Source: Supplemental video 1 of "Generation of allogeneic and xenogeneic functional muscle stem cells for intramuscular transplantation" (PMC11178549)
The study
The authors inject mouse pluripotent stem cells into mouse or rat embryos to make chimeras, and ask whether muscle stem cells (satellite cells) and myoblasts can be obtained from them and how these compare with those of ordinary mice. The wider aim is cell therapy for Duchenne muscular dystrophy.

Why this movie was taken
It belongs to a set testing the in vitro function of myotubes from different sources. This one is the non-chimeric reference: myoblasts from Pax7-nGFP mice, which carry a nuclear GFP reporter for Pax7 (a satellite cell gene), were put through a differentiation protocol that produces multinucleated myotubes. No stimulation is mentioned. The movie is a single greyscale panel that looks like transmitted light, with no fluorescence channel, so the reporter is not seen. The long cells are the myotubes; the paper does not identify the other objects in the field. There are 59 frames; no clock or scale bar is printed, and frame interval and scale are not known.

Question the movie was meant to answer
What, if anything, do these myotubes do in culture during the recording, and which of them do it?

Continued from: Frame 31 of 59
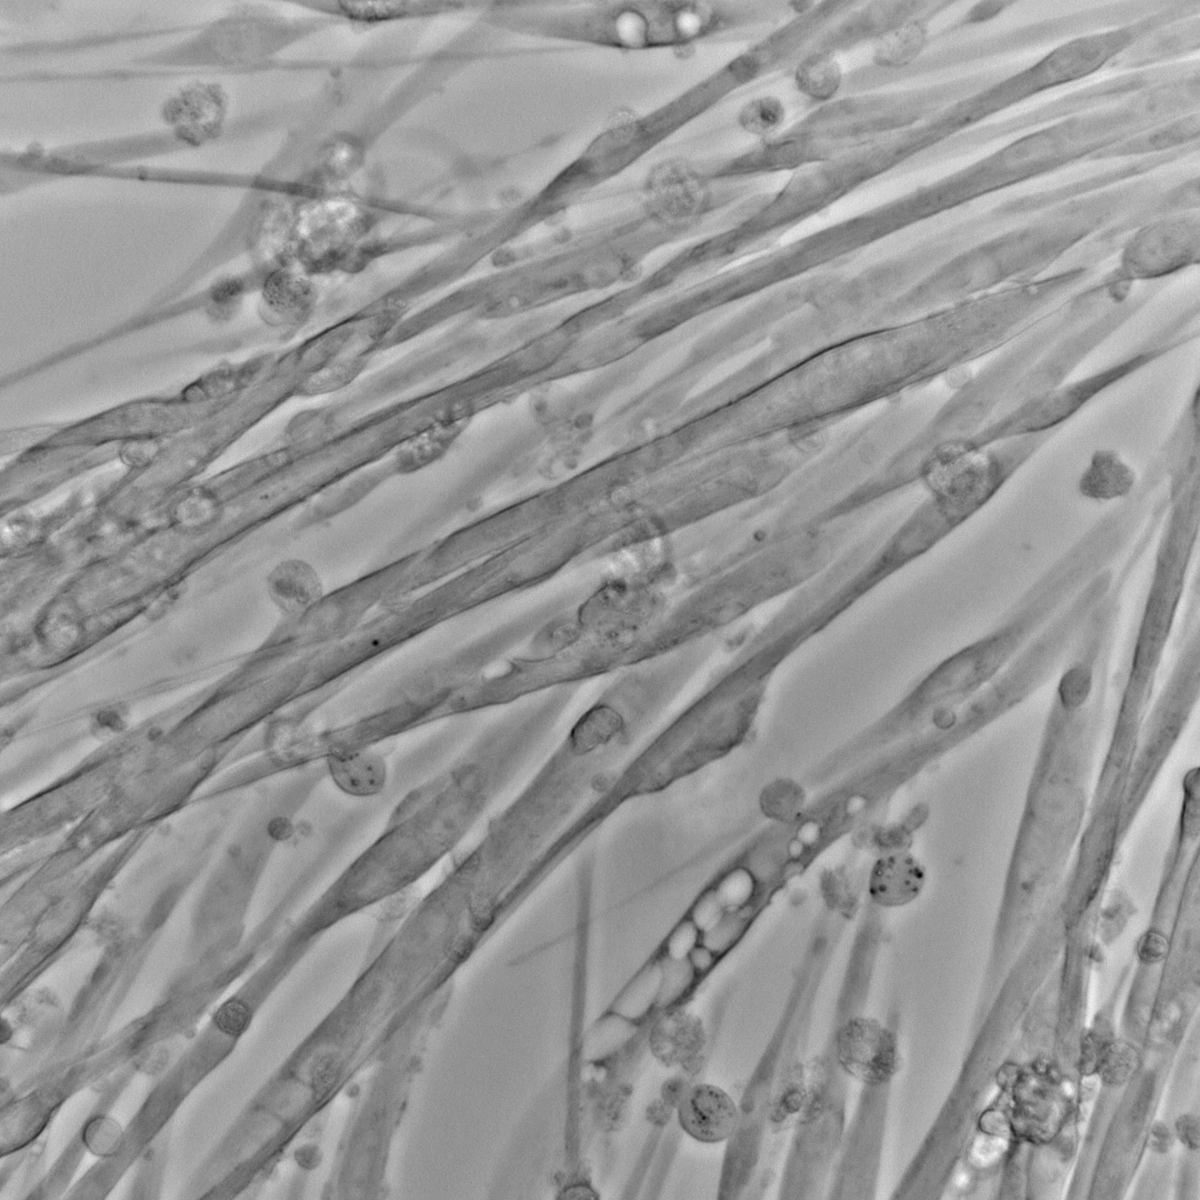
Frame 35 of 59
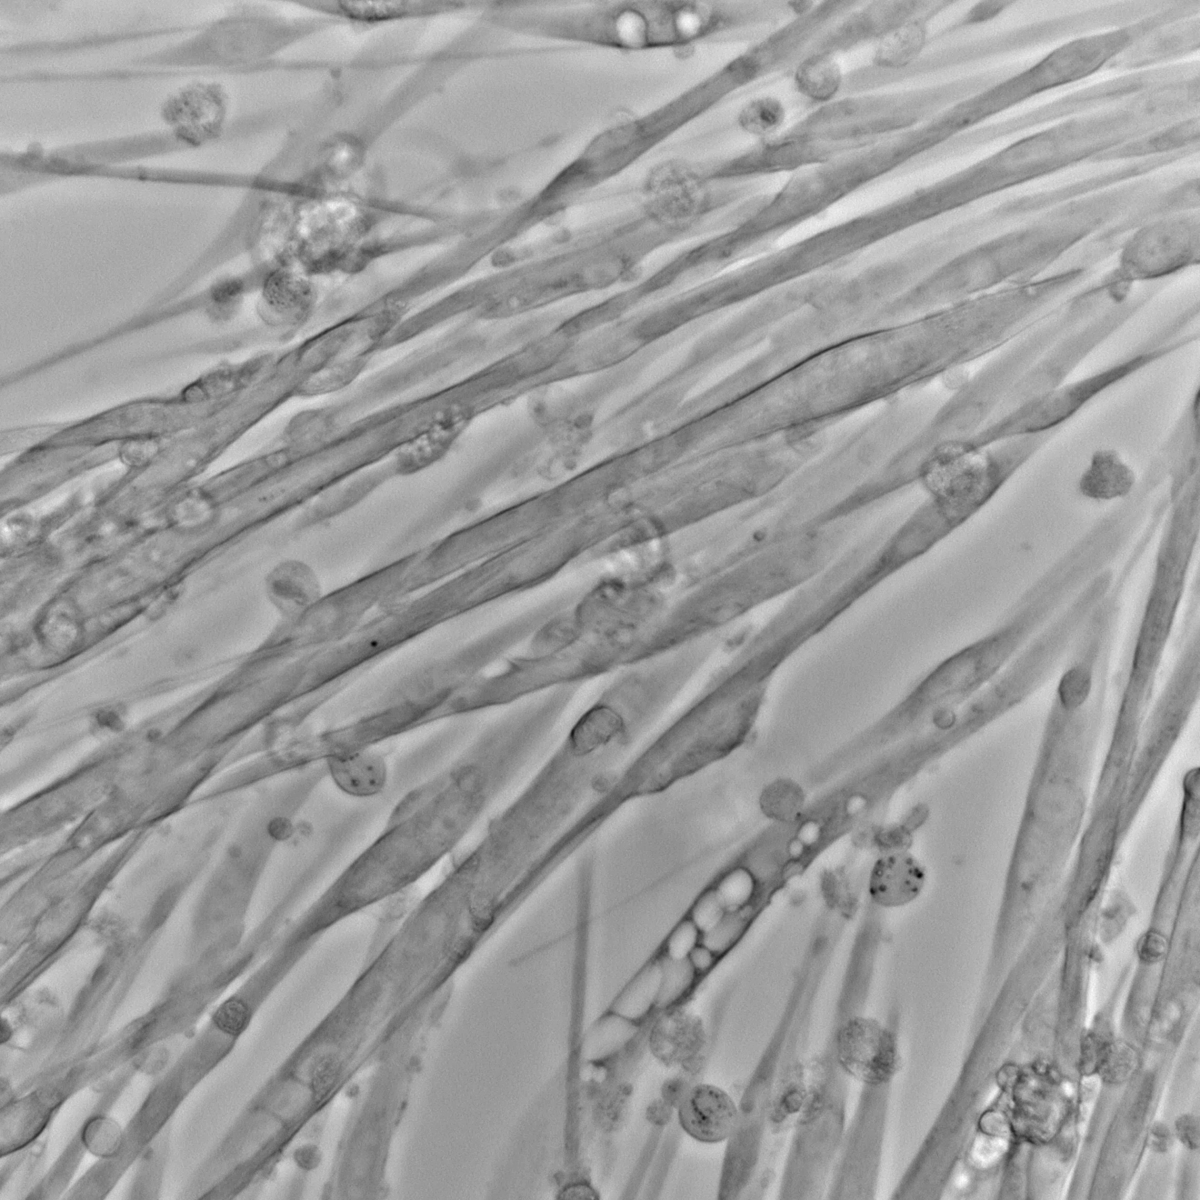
The central myotubes and the strand below them pull at frame 32, rest at 33 and 34, and start another pull at frame 35. At frame 32 the speck, the rounded body at the central edge and the lobed body below all slide toward their left-hand ends, by up to about a fifteenth of a myotube width. The upper-left strand pulls in the same frame, and the strand with the granular cell shifts sideways. At frame 35 the central movement is about half as large, and the lobed body blurs, as if caught in motion while its strand shortens.

The steep group beyond the vacuolated cell seems to follow the central one. At frame 32 its crossing has begun to bend but the granular cluster is still at rest. At frame 33 the cluster is displaced while the central myotubes have relaxed. At frame 35 the central strands are moving and the steep strands have not moved yet. This fits one twitch that starts in the central strands and reaches, or fully develops in, the steep ones slightly later, although separate twitches in successive frames could look similar.

The granular cell moves with the central strands at frame 35, so the force is shared across several parallel cells. The upper-left strand stays nearly quiet then.

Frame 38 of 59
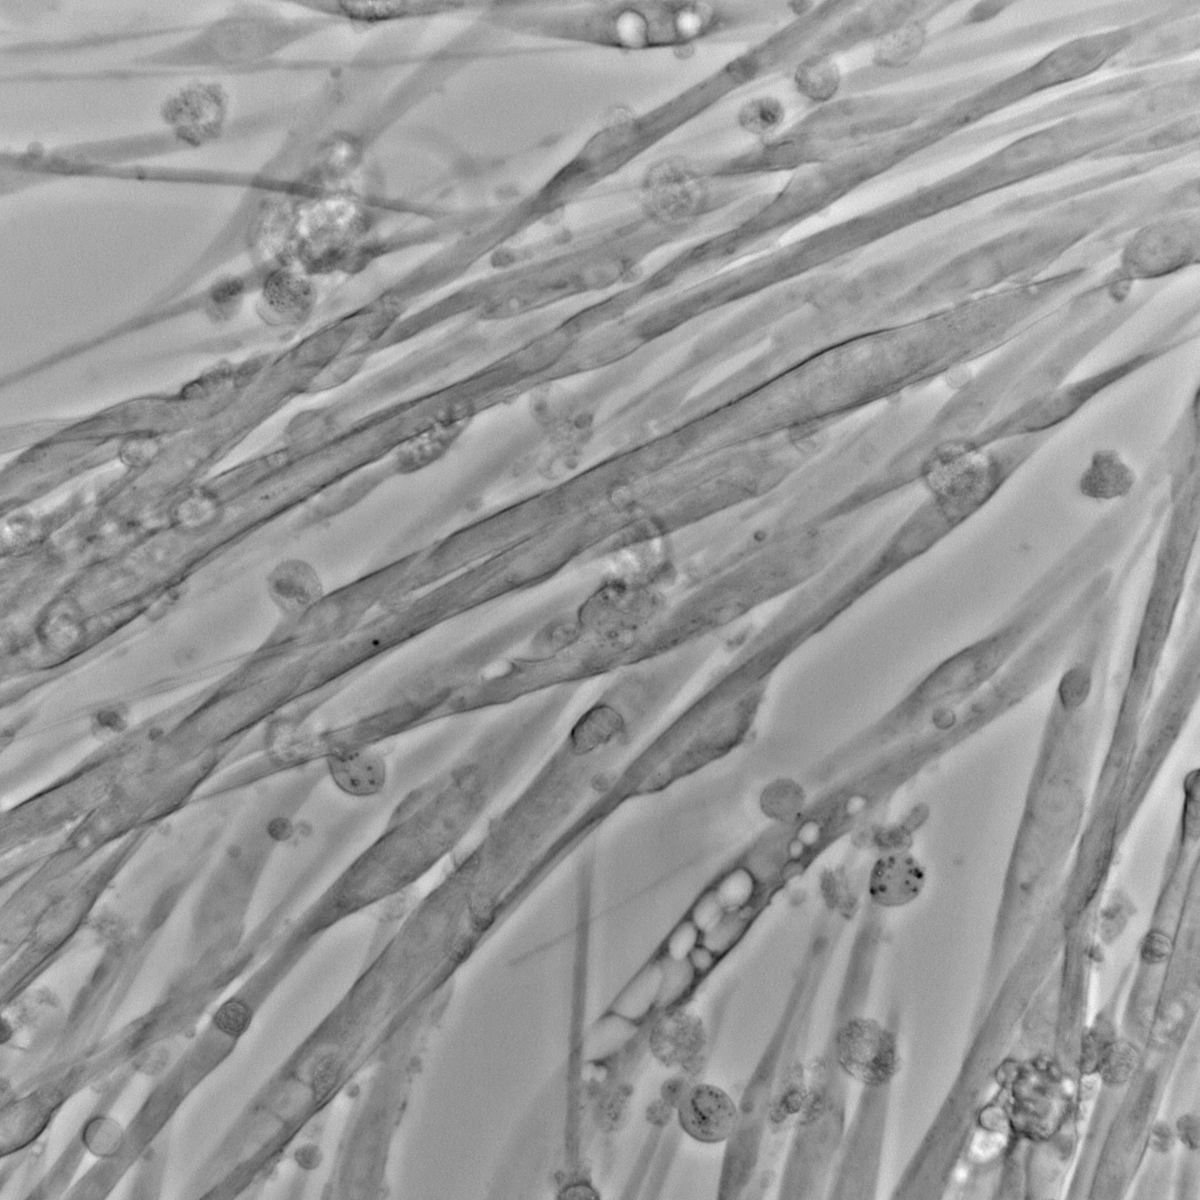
The central and steep myotubes go through another full twitch here, so they do not simply relax. By frame 36 the central strands have recovered from the pull begun at frame 35, while the granular cluster on the steep strands is raised toward the crossing. At frame 37 the central speck, the rounded body at the edge and the lobed body below slide toward their left-hand ends again, farther than at frame 35, and the steep crossing bends away from the round-capped myotube. At frame 38 all are close to rest except the cluster, which has not quite come back.

The lobed body has its sharp lobes again by frame 38, so the blurring was momentary and the strand was not damaged or detached. The late return of the cluster, with the central strands already at rest, repeats the order seen at frames 32 and 33.

The upper-left strand follows its own timing. It is slightly pulled toward its left-hand end at frame 36, rests at 37 while the others contract, and is partly pulled again at frame 38 as they relax. The vacuolated and round-capped cells shift very slightly with the steep group at frame 37 and return.

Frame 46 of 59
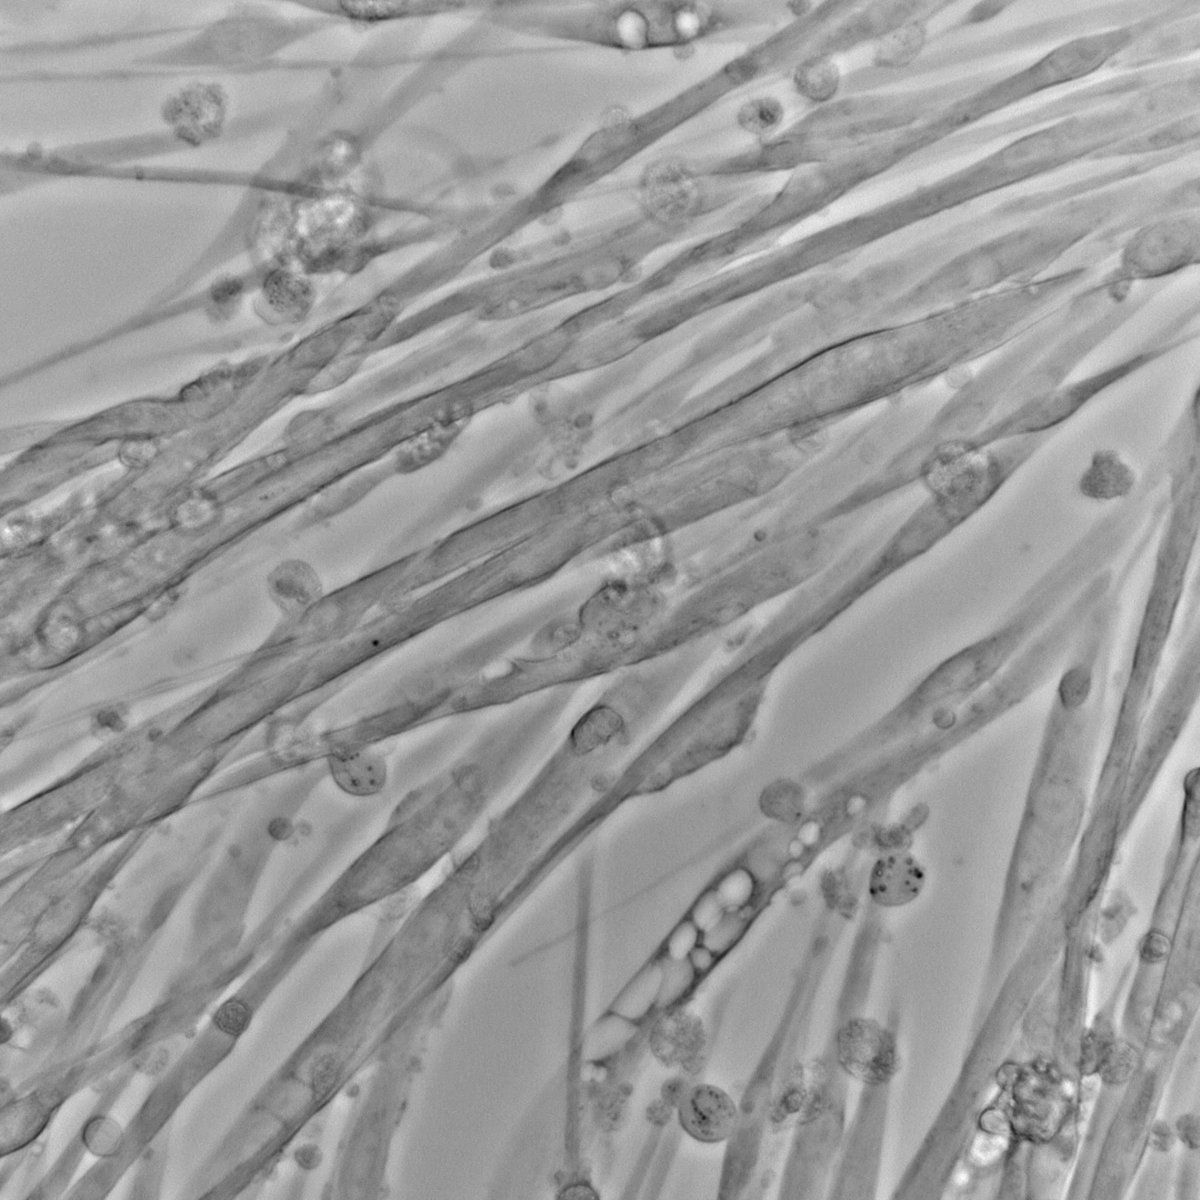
The steep myotubes beyond the vacuolated cell twitch repeatedly, and the upper-left strand pulls both with them and on its own. The steep group contracts at frames 40, 42 and 45: each time the crossing bends away from the round-capped myotube, the granular cluster rises about a seventh of a myotube width, and both return within the next frame. All groups rest, or nearly so, at frames 39, 41, 43 and 44. The pull is therefore not held from frame 42 onward; it is a series of complete twitches.

The strand below the central myotubes slides toward its left-hand end in the same three frames. The central speck and edge body join weakly, most at frame 42, as expected if these cells have already begun to relax when the cluster is at its highest.

The upper-left strand pulls at frame 40, more strongly at 42, and again at frame 46, when the steep and central strands are at rest. At frame 45 the reverse holds: the steep group contracts and the upper-left strand rests. The pairing of the two groups is thus variable, which fits separate sources whose twitches sometimes coincide. The vacuolated cell follows the steep group by a very small amount.

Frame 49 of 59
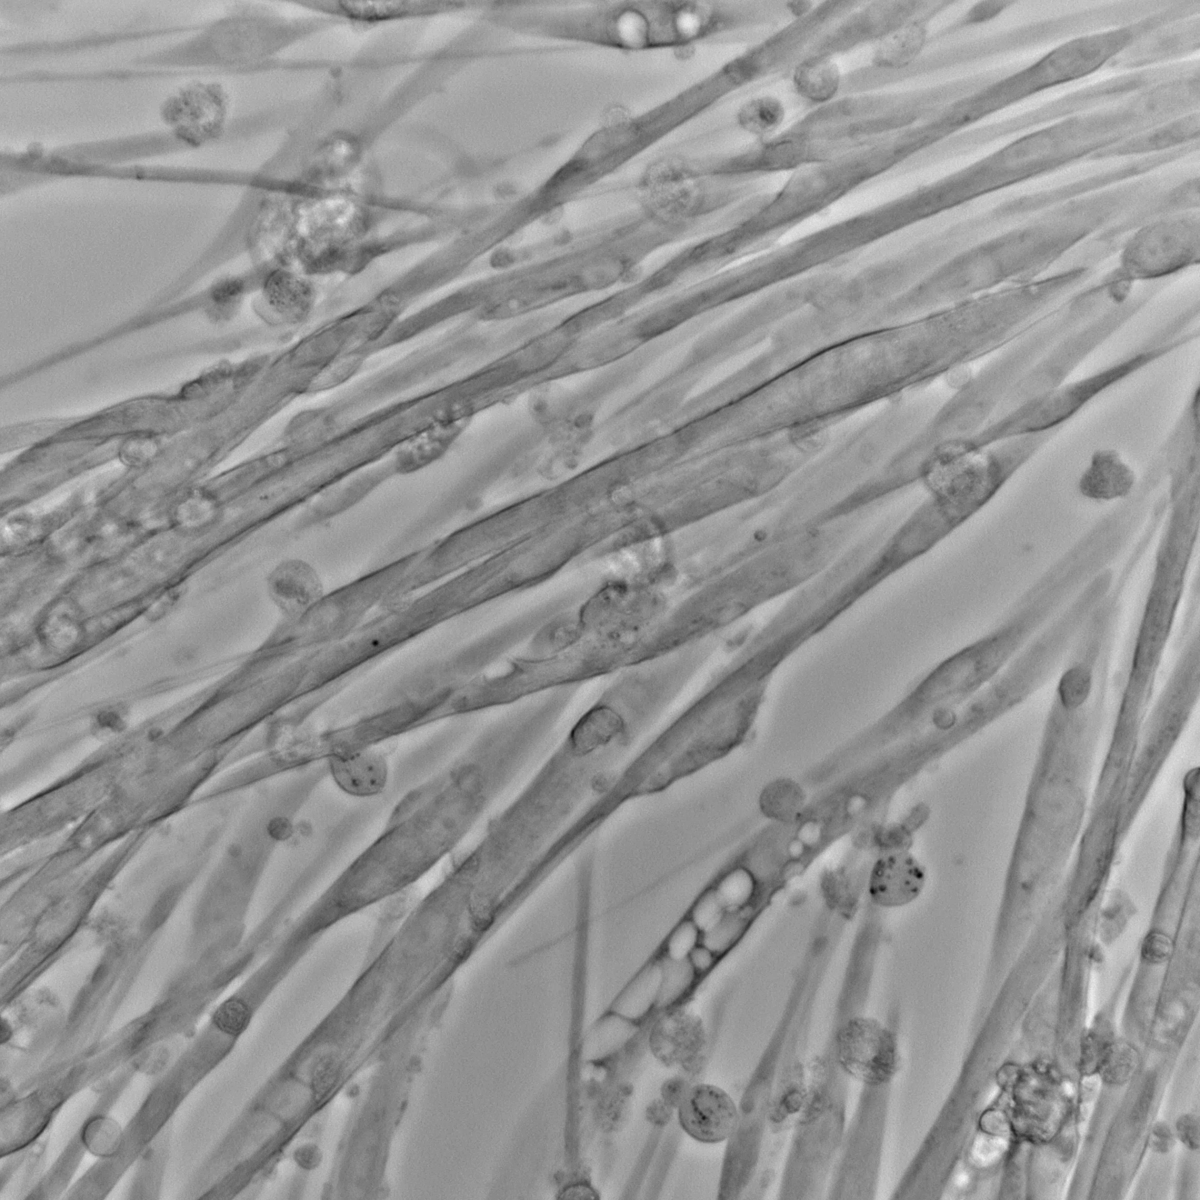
The two groups of myotubes take turns, and this stretch is not a pause. At frame 46 the upper-left strand is pulled toward its left-hand end while the other groups rest. At frame 47 it has released, and the steep strands beyond the vacuolated cell contract: the crossing bends away from the round-capped myotube, the granular cluster rises about a seventh of a myotube width, and the lobed body below the central myotubes slides toward its left-hand end. At frames 48 and 49 the steep and central strands are at rest, and the upper-left strand is pulled again, about half as far at 48 and somewhat farther at 49.

Because the first and last frames catch the same upper-left strand contracted and the same steep strands relaxed, comparing only the ends of this stretch would make the culture look quiet. The steep twitch at frame 47 is complete within a single frame interval on each side.

Two neighbouring frames with the upper-left strand displaced could be two twitches or one slower pull; the frame spacing does not decide. The alternation again argues for separate sources in the upper-left strand and in the central and steep group.

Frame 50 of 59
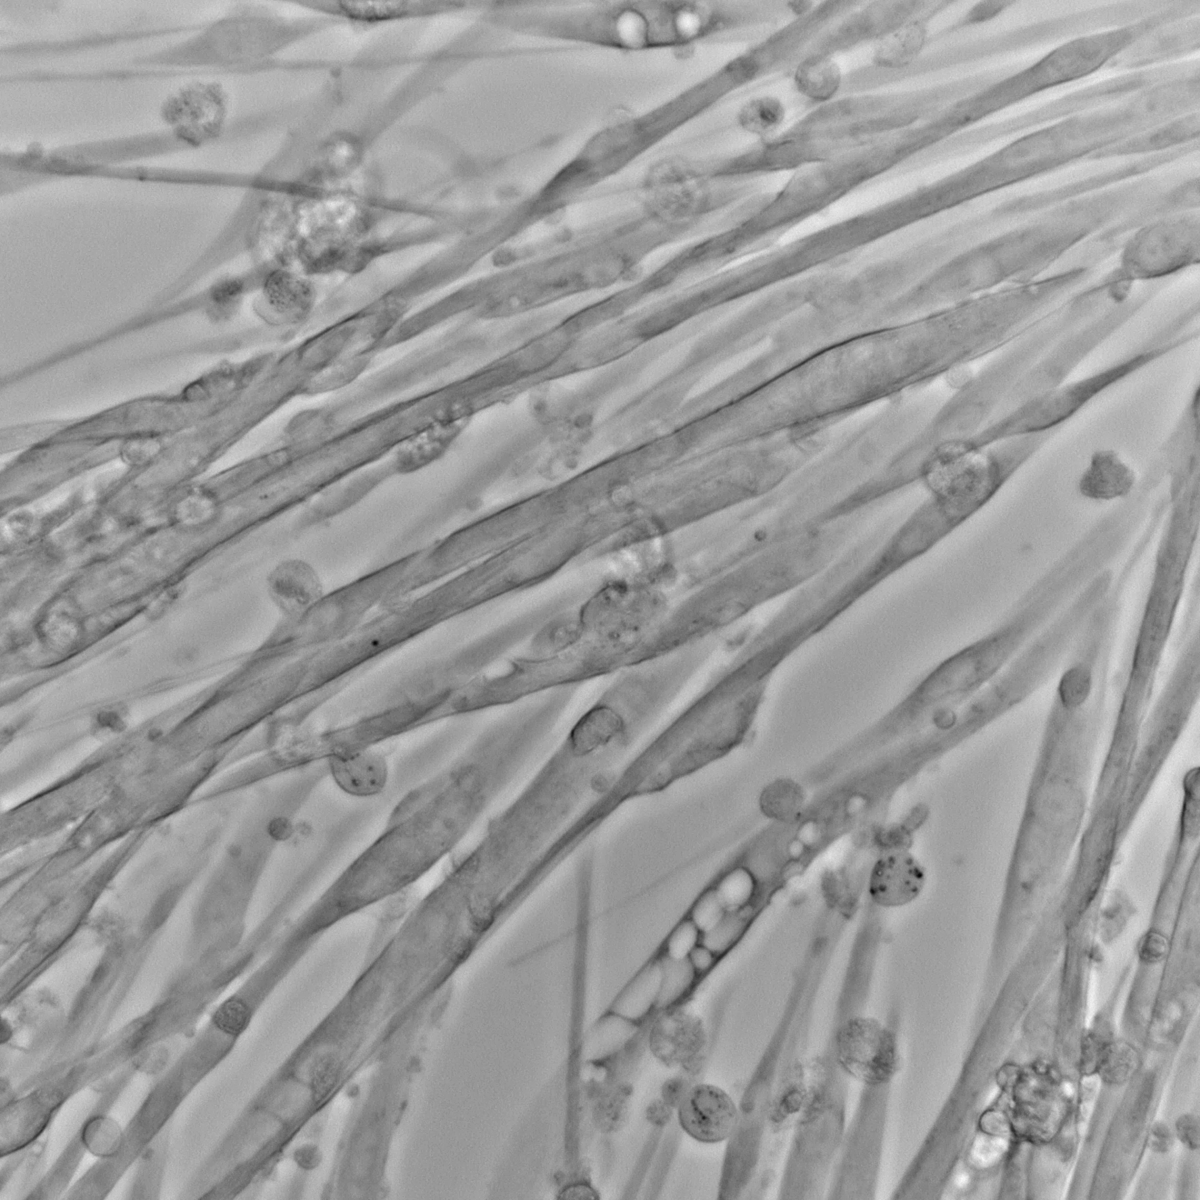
The upper-left strand relaxes within a single frame. The body over it slides back toward the right-hand end by about a twentieth of a myotube width, most of the way to its resting place, and the strand's folded edge opens from a compact ridge into rounded lobes. The outline where its tip overlaps the strand beneath takes up its resting form. This is elastic recoil after actomyosin lets go of the pull seen at frame 49, so the lobed edge belongs to the relaxed cell; the compact edge is the shape it has while drawn toward its left-hand end.

The other groups do not take part. The central speck, the lobed body below it and the steep crossing beyond the vacuolated cell are at rest in both frames, and the vacuolated cell is unchanged. The granular cell on the neighbouring strand barely moves. A recoil this local, in one strand lying beside others that stay still, shows that little force passes sideways between these myotubes and fits a source of contraction within or beyond the left end of this strand. Its firing is probably spontaneous, although firing itself is not recorded.

